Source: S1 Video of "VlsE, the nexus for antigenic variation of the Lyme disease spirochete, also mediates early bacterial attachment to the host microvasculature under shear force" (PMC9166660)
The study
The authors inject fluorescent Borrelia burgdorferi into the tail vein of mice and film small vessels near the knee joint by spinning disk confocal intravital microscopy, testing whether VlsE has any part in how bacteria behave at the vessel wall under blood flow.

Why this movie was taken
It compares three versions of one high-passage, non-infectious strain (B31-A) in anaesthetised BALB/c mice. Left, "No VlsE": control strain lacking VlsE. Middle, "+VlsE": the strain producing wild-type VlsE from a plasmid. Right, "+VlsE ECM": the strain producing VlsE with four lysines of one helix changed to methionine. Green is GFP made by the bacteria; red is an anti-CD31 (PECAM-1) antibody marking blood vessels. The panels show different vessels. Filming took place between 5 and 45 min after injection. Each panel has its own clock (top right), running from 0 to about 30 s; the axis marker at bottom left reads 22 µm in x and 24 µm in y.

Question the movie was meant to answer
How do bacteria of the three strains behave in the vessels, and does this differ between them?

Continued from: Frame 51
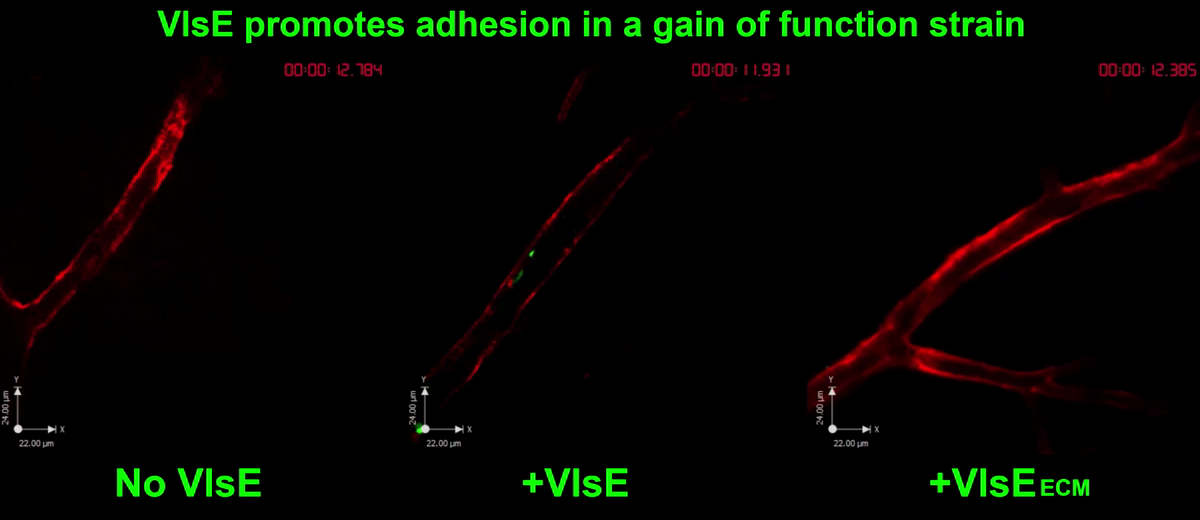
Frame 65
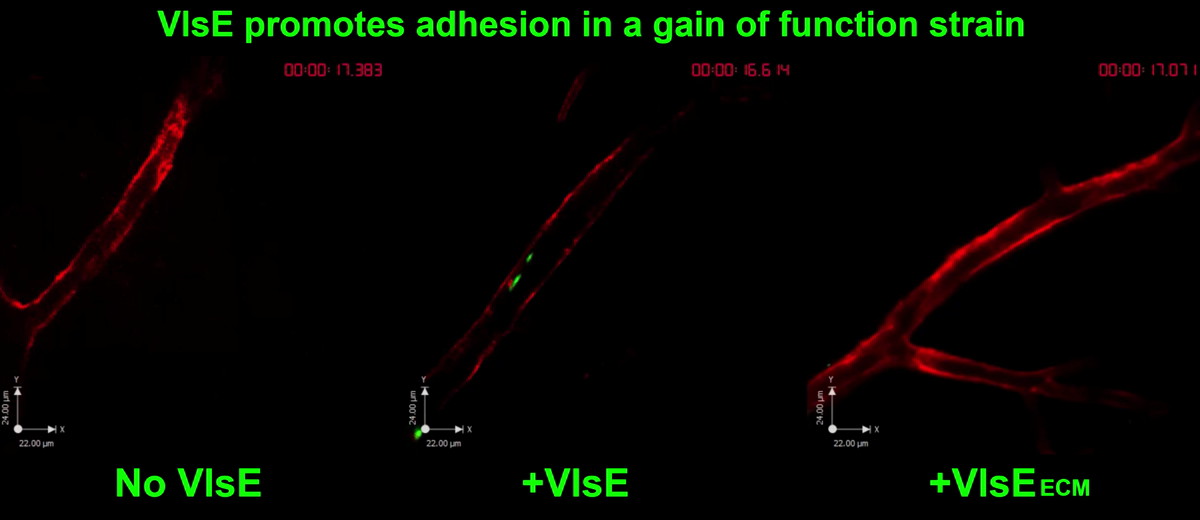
A +VlsE ECM bacterium now brakes to a halt, flexes in place for about 2 s and leaves, near the far end of the side branch. It enters at 12.659 s, about 16 µm long, moves at roughly 70 µm/s to 12.876 s, slows to about 17 and then 7 µm/s, and from 13.657 to 14.934 s shifts by no more than about 1 µm. It stays within about 3 µm to 15.612 s, its body passing through arch, hook and straight forms, and is gone by 16.006 s. Deceleration to arrest with mobile ends suggests a temporary tether on part of the cell, with flagellar bending or flow moving the rest; local stagnation of plasma could also contribute. The cell lies just outside the CD31-marked walls, perhaps in an unlabelled or out-of-focus vessel, so it cannot be scored firmly as endothelial adhesion.

The +VlsE pair keeps its hold to 16.614 s, through another shared shift of about 6 µm at 12.324 s that reverses by 12.894 s. Both cells dim and then become bright and compact again, so the dimness reflected focus or posture rather than progressive detachment. The control still shows no clear bacterium.

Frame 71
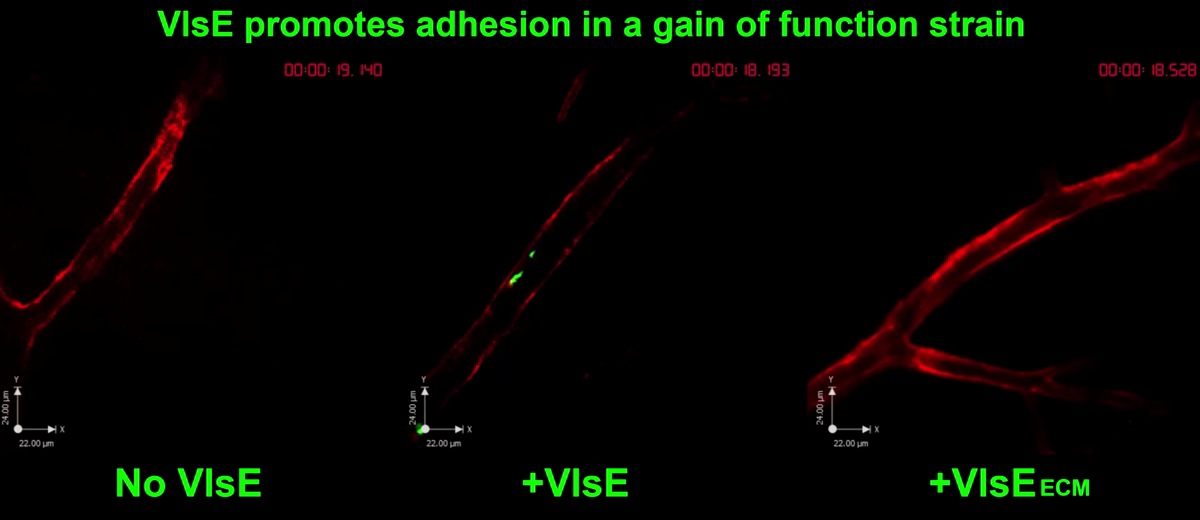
The +VlsE pair is now close to lasting arrest: both cells have held for 18.2 s with no progressive drift along the endothelium. In other intravital work on *Borrelia*, brief tethers and slow dragging are distinguished from stationary adhesions, which keep one position for at least 20 s (PMC2408724). Dragging would need bonds to fail at the trailing end while new ones form ahead. Here the pair and the bacterium beyond the lower end shift together by about 6-8 µm at 17.577 s, then return and sharpen by 17.976 s, so probably only the tissue moved.

The signal at the lower resident rises about fourfold between 16.791 and 18.193 s, from a dot to a longer, kinked body, while its partner stays equally bright. A change of focus should have affected both, so a second bacterium has probably stopped against the resident, although one anchored cell swinging a free segment into the focal plane is possible.

In the +VlsE ECM panel, a faint GFP signal touches the far end of the main vessel at 18.243 s and is gone by 18.528 s, perhaps a passing bacterium. The control still shows no clear bacterium.

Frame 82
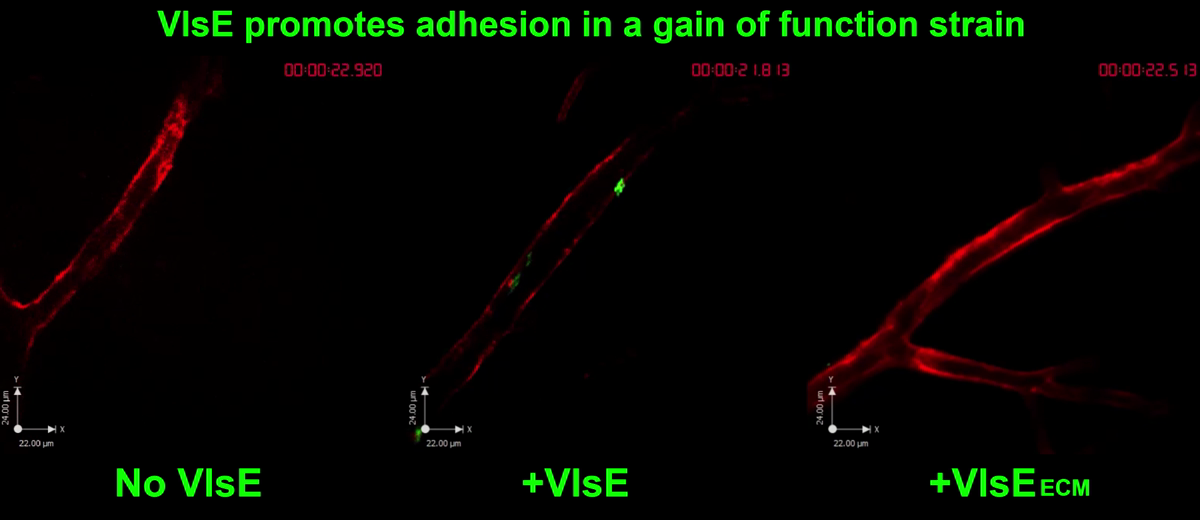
The +VlsE pair has now held for 21.8 s, so both bacteria pass the 20 s mark used elsewhere to define stationary adhesion. Blood drag has acted on them throughout without measurable creep along the endothelium, so their bonds probably last, or are replaced faster than they fail. At 21.813 s both look dim and ragged and have shifted about 3 µm together with the bacterium beyond the lower end, probably more tissue motion.

The extra signal over the CD31-rich patch persists through two further tissue jolts, at 18.467 and 19.248 s, and is gone by 19.648 s, leaving a thinner resident. If it was a second bacterium, it paused there for at least a second and then let go, a short tether beside two long ones.

A new bacterium enters the upper vessel at 21.539 s and lies by the opposite wall at 21.813 s, about 37 µm farther along, roughly 135 µm/s; only persistence would show capture. The +VlsE ECM vessel shows at most a faint fixed speck near its main end, and the control no bacterium.

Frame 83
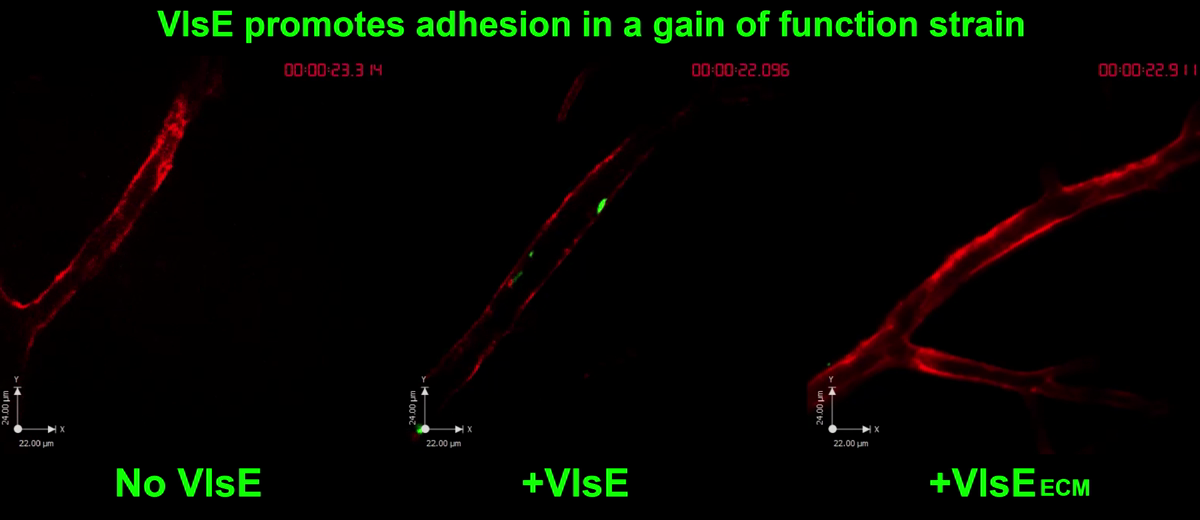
The newly arrived +VlsE bacterium slows beside the opposite wall but is not captured: within 0.283 s it travels about 15 µm along the vessel, toward the lower end. The resident pair and the bacterium beyond that end meanwhile shift about 3 µm the other way, completing the tissue jolt, so the mover covers nearly 18 µm relative to them, roughly 60 µm/s. That is less than half its speed over the preceding interval, and matches the 45-60 µm/s estimated near this wall earlier. In other venules this range is scored as short dragging on the endothelium (PMC2408724). Bonds that break soon after they form could be braking the cell, but a pulse of slower flow or plasma near the wall would do the same.

All the cells sharpen together, so the ragged outlines at 21.813 s probably came from tissue motion, not from bacterial folding. The pair keeps its hold to 22.096 s.

In the +VlsE ECM panel, a faint speck stays just outside the main vessel's end, too small to identify as a bacterium. The control still shows none.

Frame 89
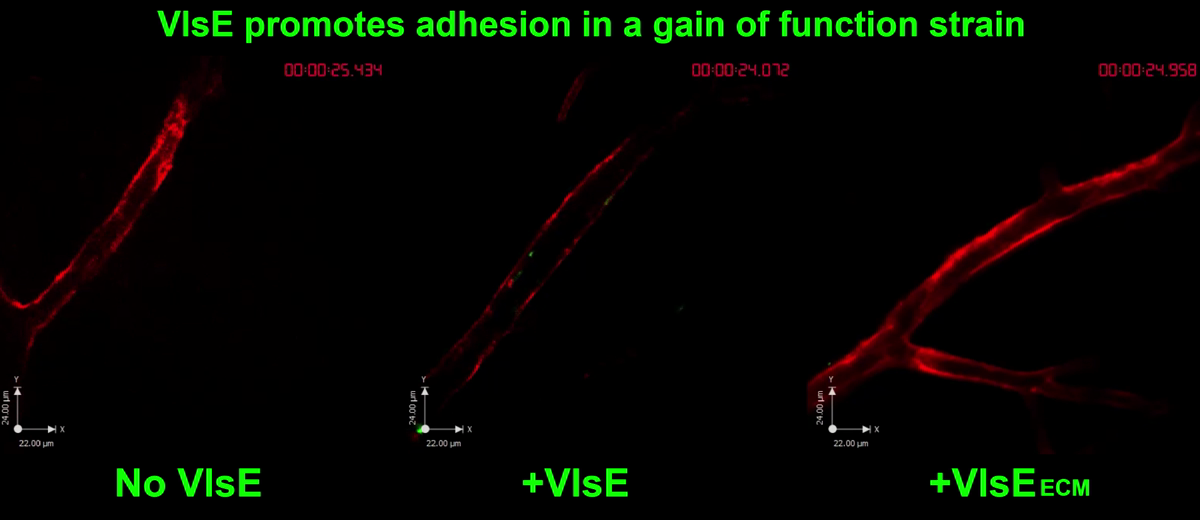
The +VlsE bacteria near the opposite wall travel in a stop-start way while the resident pair stays anchored, now for 24.1 s. The bright cell seen at 22.096 s is probably the one about 38 µm farther along at 22.491 s, or 34 µm after allowing for a small shared tissue shift, which gives roughly 85 µm/s: it slowed and has now sped up again. It is gone by 22.873 s. Another appears in the upper vessel at 23.090 s and, if it is one cell, advances at about 75, then 120 µm/s before disappearing. A third covers about 37 µm by 24.072 s, roughly 95 µm/s.

These speeds lie in and just above the range scored elsewhere as short dragging or transient tethering, in which bacteria slow, touch the endothelium and let go (PMC2408724). Cycles of brief bonds would make speed vary like this, but so would pulsing flow or changing distance from the wall, and the blood itself is not visible. Carrying VlsE does not guarantee capture.

The +VlsE ECM panel shows only the speck outside the vessel, and the control no bacterium.

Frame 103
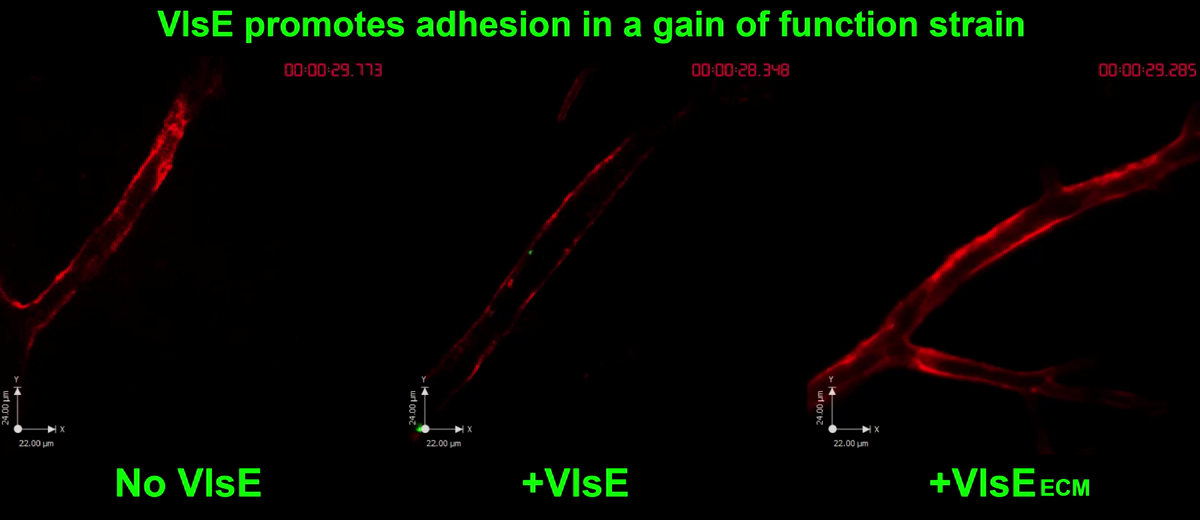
One of the two arrested +VlsE bacteria is no longer detectable, while the other holds through 28.3 s. The lower resident is still beside the CD31-rich patch at 24.563 s, is less than half as bright at 24.851 s, and is gone by 25.540 s, even when its partner is sharp. Its last bonds may have failed under drag. However, both residents had already dimmed several-fold, and this one fades in place before it vanishes, so tilting or loss of focus could equally hide it. A faint bacterium about 30 µm farther along at 25.540 s, and about 40 µm beyond that at 25.933 s, could be the released cell or another passer.

The remaining resident and the bacterium beyond the lower end shift together at 25.246, 26.219 and 27.174 s, nearly 1 s apart, and return each time, as breathing would produce. In a faintly marked neighbouring vessel, a dim GFP signal covers about 90 µm between 24.072 and 24.563 s, near 180 µm/s. A roughly 20 µm flow-aligned bacterium in the main vessel at 27.844 s is gone by 28.238 s.

Only +VlsE shows holding beyond 20 s. The ECM vessel held one object for at least 8.8 s. The control showed no clear bacterium, which suits weak adhesion but leaves failed encounters unseen.

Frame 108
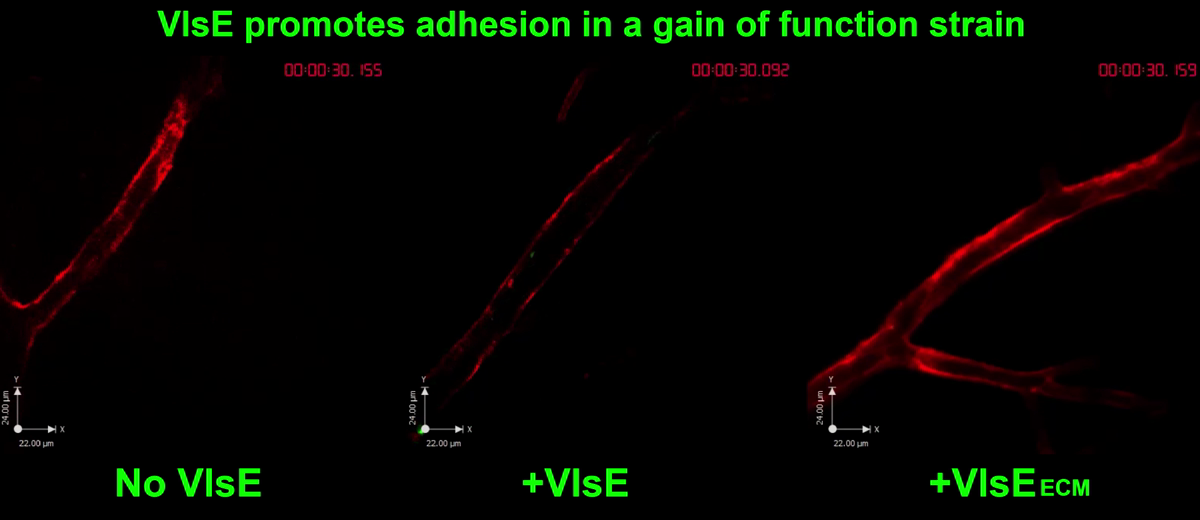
One +VlsE bacterium ends the movie still gripping the endothelium, so its bonds have resisted or been replaced under blood drag for 30.1 s. It shifts with the cell beyond the lower end by about 6-7 µm at 28.851 s and both are back by 29.134 s, the familiar tissue jolt. Its signal is now only a small fraction of its starting level, so dimming, probably bleaching or focal drift, is not detachment. Its former partner stays undetected even when the resident is sharp, which fits detachment but does not prove it.

A bright bacterium beside the opposite wall travels about 50 µm between 29.414 and 29.807 s, roughly 130 µm/s, and is gone by 30.092 s. That equals the fastest cells seen earlier in this vessel, so it had little or only momentary contact. Fainter cells also pass without holding. Even with VlsE, then, lasting capture is rare, and it probably needs several bonds at once.

The control and +VlsE ECM recordings end at about 30.16 s without a clear new bacterium. Only +VlsE shows lasting adhesion here, but one vessel per strain cannot prove that VlsE or its lysines cause the difference.

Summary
To leave the blood, *Borrelia burgdorferi* must first form bonds with endothelium strong enough to resist drag. In the +VlsE vessel, two bacteria kept their places at one CD31-marked wall from 0 s. One faded at 24.851 s and was gone by 25.540 s, detached or out of focus; the other held to 30.092 s. A further GFP-positive object beyond the vessel's lower end also stayed. All three repeatedly shifted together and returned (for example at 5.297-5.788 s), sometimes nearly 1 s apart, which fits breathing better than slipping; the CD31 outline is a fixed reference and cannot show this motion. Many other +VlsE bacteria travelled through without lasting capture, most at roughly 45-135 µm/s. One dragged along the residents' wall at about 30 µm/s (9.500-10.069 s), and another slowed from about 135 to 60 µm/s and sped up again (21.539-22.491 s). In the +VlsE ECM vessel, one small object stayed beside the branch point to about 8.8 s, fading as the tissue left focus; one bacterium crossed the branch mouth at 9.436 s; and another braked from about 70 µm/s to a halt near the far side branch, flexed in place and left (12.659-15.612 s). The control showed no clear bacterium.

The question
The movie answers this partly. Bacteria making wild-type VlsE show passage, slowing and dragging, and arrest: the resident pair is present at 0, 5.788, 8.827 and 21.813 s, and one remains at 30.092 s. The ECM strain shows far fewer bacteria, one retention to about 8.8 s whose true end is hidden by focus, and one arrest of about 2 s, so it is not without grip. The control shows neither holding nor slow passage. In other venules, spirochetes that do not touch the wall move too fast to be seen except as blurs (PMC2408724), so an empty-looking vessel is what a non-adherent strain should give; the non-infectious strain in the study's companion movie looks the same. This pattern fits VlsE promoting attachment, with the four lysines contributing. However, each strain has one vessel, with unknown flow and unknown numbers of circulating bacteria. Proof needs rates of each interaction across many vessels and mice, with blood counts.

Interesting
1. A +VlsE bacterium disappeared after more than 24 s at one place. Long adhesion may therefore be reversible, through bond turnover. Unsure: it faded in place, and both residents had dimmed several-fold, so focus or bleaching could hide it. Longer volumetric filming, with lifetimes measured at controlled shear in flow chambers, would test this.

2. Passing +VlsE bacteria sped up and slowed within the range scored elsewhere as transient tethering and dragging (PMC2408724). VlsE may thus supply brief bonds as well as arrest. Moderately likely; pulsing flow or distance from the wall could also explain it, and cell identity between frames is uncertain. Faster imaging with tracer beads, compared across all three strains, would separate flow from adhesion.

3. The two residents lay within about 20 µm on one wall, the lower beside a CD31-rich patch where another bacterium also seemed to pause, and the ECM object sat at a branch. Local endothelium or disturbed flow might favour capture; in skin venules, stationary adhesions are mostly at endothelial junctions (PMC2408724). This is a weak guess from a few objects. Mapping many adhesion sites against junctions, glycosaminoglycans and local shear, then removing glycosaminoglycans enzymatically, would test it.

